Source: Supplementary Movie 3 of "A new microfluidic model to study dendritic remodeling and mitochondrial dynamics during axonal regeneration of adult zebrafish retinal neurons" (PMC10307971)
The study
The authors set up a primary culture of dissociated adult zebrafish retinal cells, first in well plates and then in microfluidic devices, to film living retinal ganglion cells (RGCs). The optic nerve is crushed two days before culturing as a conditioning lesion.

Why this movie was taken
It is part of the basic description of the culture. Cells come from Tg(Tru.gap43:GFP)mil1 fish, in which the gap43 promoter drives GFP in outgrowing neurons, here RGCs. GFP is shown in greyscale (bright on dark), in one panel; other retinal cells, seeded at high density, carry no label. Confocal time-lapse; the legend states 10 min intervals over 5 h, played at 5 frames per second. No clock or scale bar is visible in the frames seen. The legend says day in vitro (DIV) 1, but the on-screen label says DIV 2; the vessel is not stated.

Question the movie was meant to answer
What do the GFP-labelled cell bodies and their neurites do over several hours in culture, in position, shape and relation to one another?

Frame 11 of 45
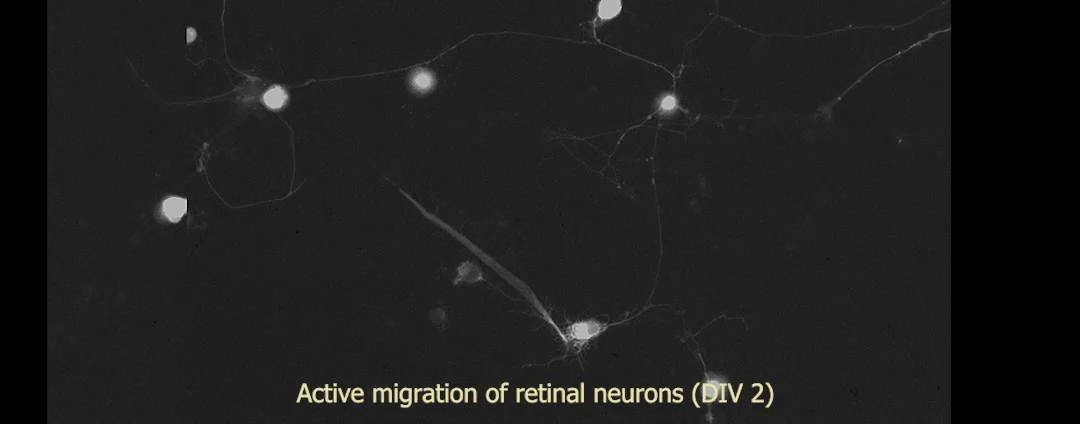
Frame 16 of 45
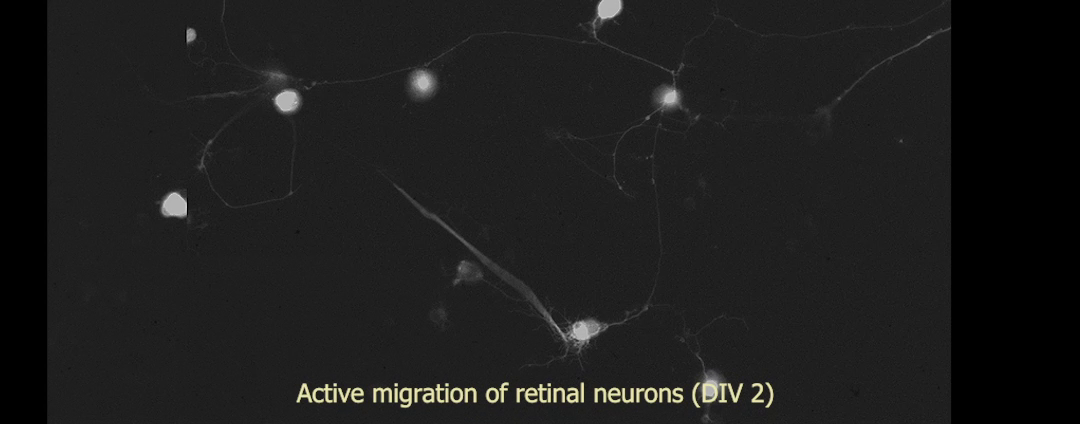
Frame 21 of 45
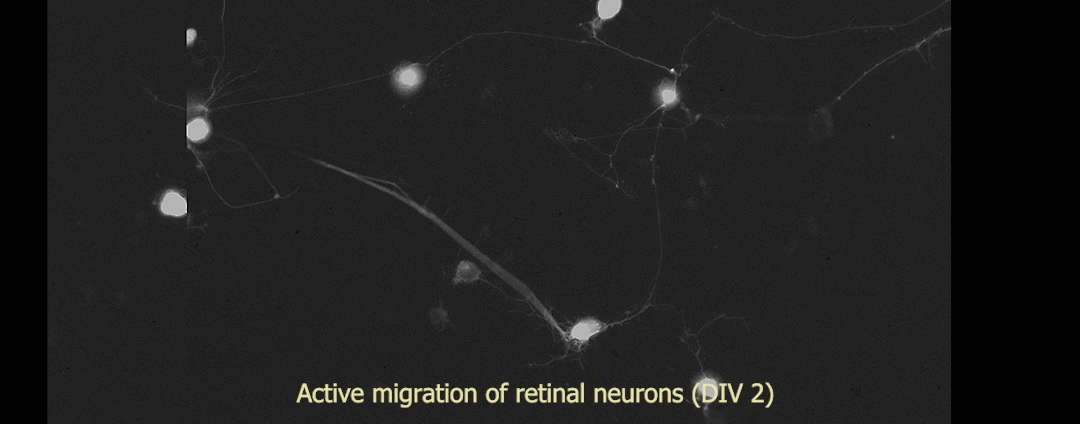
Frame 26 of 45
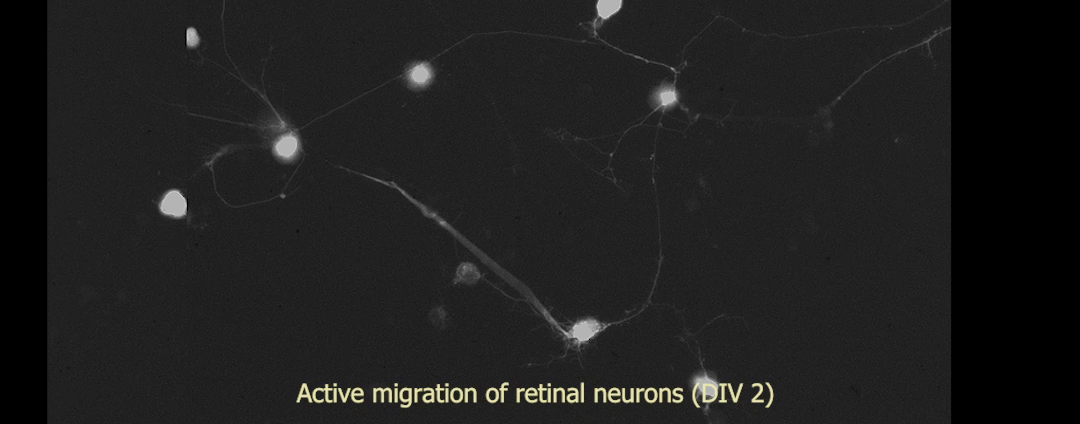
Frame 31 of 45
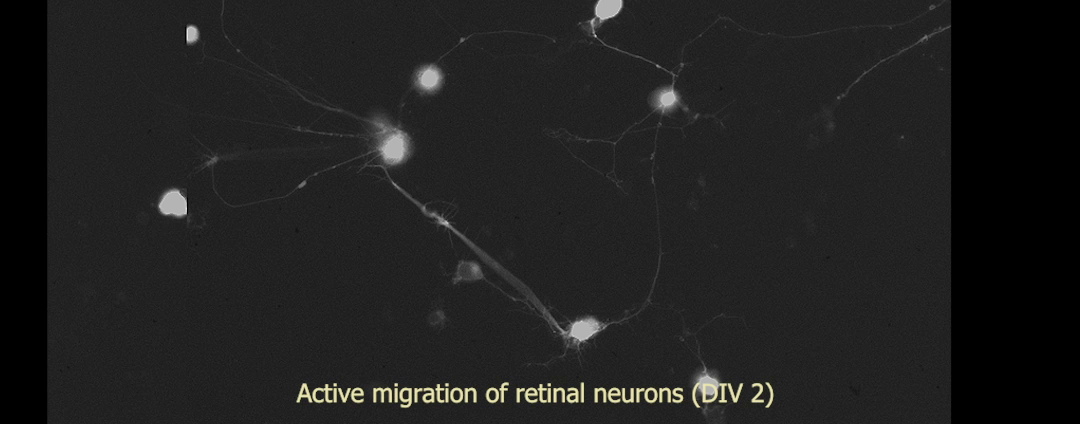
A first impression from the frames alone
Two fixed points on the growing process foreshadow where its filopodial tuft and its fork form. Seen: at frame 11 the shaft has a slight kink with one or two tiny spikes. In the same place relative to the field, it shows a kink at 16, spikes and the base of a split at 21, a swelling at 26, the filopodial tuft at 31 and 36, and the fork vertex at 41. A second point, the elbow of the loose strand at 21, becomes a bright node at 26 and remains the elbow of the outer arm at 31, 36 and 41. Known: adhesion sites can stabilise neurites and local actin can seed filopodia and branches. Inference: the neurite may keep a positional memory at early substrate or cell contacts, perhaps on unlabelled retinal cells, and later remodel there. The notes treat tuft and fork as new events.

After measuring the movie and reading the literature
One neurite keeps two bends in place
In one growing retinal nerve-cell process, two bends stay near the same spots of the dish in most images; a burst of fine spikes later appears beside one of them and a fork is last seen next to it, but whether the bends cause or predict these events cannot be told from one process.

The claim that bends foretell where a tuft and fork form could not be tested: there is one process, one tuft and one fork, and no adhesion, actin or force marker. What can be checked is where things lie.

The file's 45 frames hold nine distinct pictures, so seven images carry the finding. The cell beside the shaft drifts by at most 2 px. The mid-shaft kink is real and stays in place in 6 of 7 images; in the seventh it is reversed and the shaft lies about 11 px aside. The elbow nearer the tip is measured at one place in 4 of 7 images, seen by eye in one, and about 10 px off in two.

The tuft arises beside the kink: its bright centre is 10-13 px from the near bend and 18-22 px from the far one, and later shifts toward it. Early spikes are scattered over about 45 px, although 2 of 4 early images have one close to the later tuft centre. The fork is first seen further out and is about 25 px nearer the soma at 41, level with the kink along the shaft but 12-13 px from it in the plane. As 41 is the last distinct image, nobody can say that it stopped there.

Meanwhile a neighbour's soma moves to the process tip at 31 and on past it. Two strands were already apart at 21. My reading, at about 50%, is that the process is held at a few points and its strands separate under load. The pull is inferred. Against it, GFP at tuft and kink begins to rise at 21-26, before the soma reaches the tip, and any anchor at the kink was not rigid. GFP there ends up to threefold above frame 16 while the mid-shaft is flat, but the kink value at 41 includes the fork arm.

Controls are weak. Other bends in the field acquire no tuft or fork by eye, but they were not counted and no moving cell touched them. In Video 2, one of two bends holds within 3 px and the shaft at the other shifts 20 px; neither gains a fork. Videos 4 and 6 are too coarse.

The source paper uses this movie for migration and clustering only; Figures 2, 4 and 8 and searched text and supplement do not discuss bends. PMC5478281 already describes unzipping under pull with immobile adhesion points. What remains is a single case in an adult zebrafish RGC. A test would follow many neurites with adhesion and actin reporters.

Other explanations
1. Positional memory: an early adhesion seeds local actin, hence tuft and branch (about 15%). For: kink comes before both; spikes near the later tuft centre in 2 of 4 early images; fork level with the kink along the shaft at 41. Against: tuft is 10-22 px away, spikes are scattered, fork is first seen distally. A bend near the shaft base (about (532,290)) gains no new tuft or fork by eye, but it was not measured and the base already bears filopodia. Bends on other neurites in the field were judged by eye and not counted; they were not touched by a moving cell, so they are weak controls.
2. Former growth-cone pause or turn sites (about 15%). For: sharp shaft ends near the elbow at 11-16; Video 2 has one side sprout near a former cone position at 70-87, gone by 103. Against: no pause is resolved at the kink; the shaft passes it between 6 and 11.
3. The neighbour's filopodia overlie the shaft and are mistaken for its arms or spikes (about 10%). One colour cannot exclude it; the thickened shaft argues against it for the whole tuft.
4. Contact with an unlabelled cell (about 7%): faint blobs lie near (485,230), not at the kink; untested.
5. Display, drift or focus artefact (about 3%): drift is small and separate images agree.

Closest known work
Nearest, PMC5478281 (opened): mouse olfactory axon shafts zip and unzip; vertices move until equilibrium; entangled vertices cannot recede; pull by explant contraction opens triangular loops; immobile substrate adhesion points are in the model. Same: moving split, fixed points, pull. Differs: embryonic mouse explants and a measured mechanism. Left as new: only one adult zebrafish RGC process beside a migrating neighbour, with a tuft beside a pre-existing bend.
PMC8899016 (opened): actin patches precede axonal filopodia and branches. Same: local precursor on a shaft. Differs: actin reporter, seconds scale, no bend.
PMC5645936 (opened): shaft filopodia precede branches; its reference list names Szebenyi et al. 1998 on branches from growth-cone pause regions, which was not opened.
PMC6783273 (search result only): migration and outgrowth shape cultured networks; no fixed shaft points in what was read.

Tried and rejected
(a) Host-soma registration: the crop included caption text; small cell used instead. (b) Elbow curvature along the bent path: the path itself turns about 20 deg at arc 216; repeated on a straight line. (c) Automatic spike counts miss spikes seen by eye at 21 and 26, so a missing peak is not evidence. (d) The turn detector also gives scattered turns at 32-56 px; only the repeated pair is trusted. At 21 it follows the main strand, so the loose-strand elbow is by eye. (e) Video 2 trace is sampled every 12 px; an earlier draft called both its bends fixed, but the numbers support one of two. (f) The earlier draft said the fork stops at the kink; with one final image this is withdrawn. (g) No chance probability was given: the place was chosen after seeing the result, n is 1.

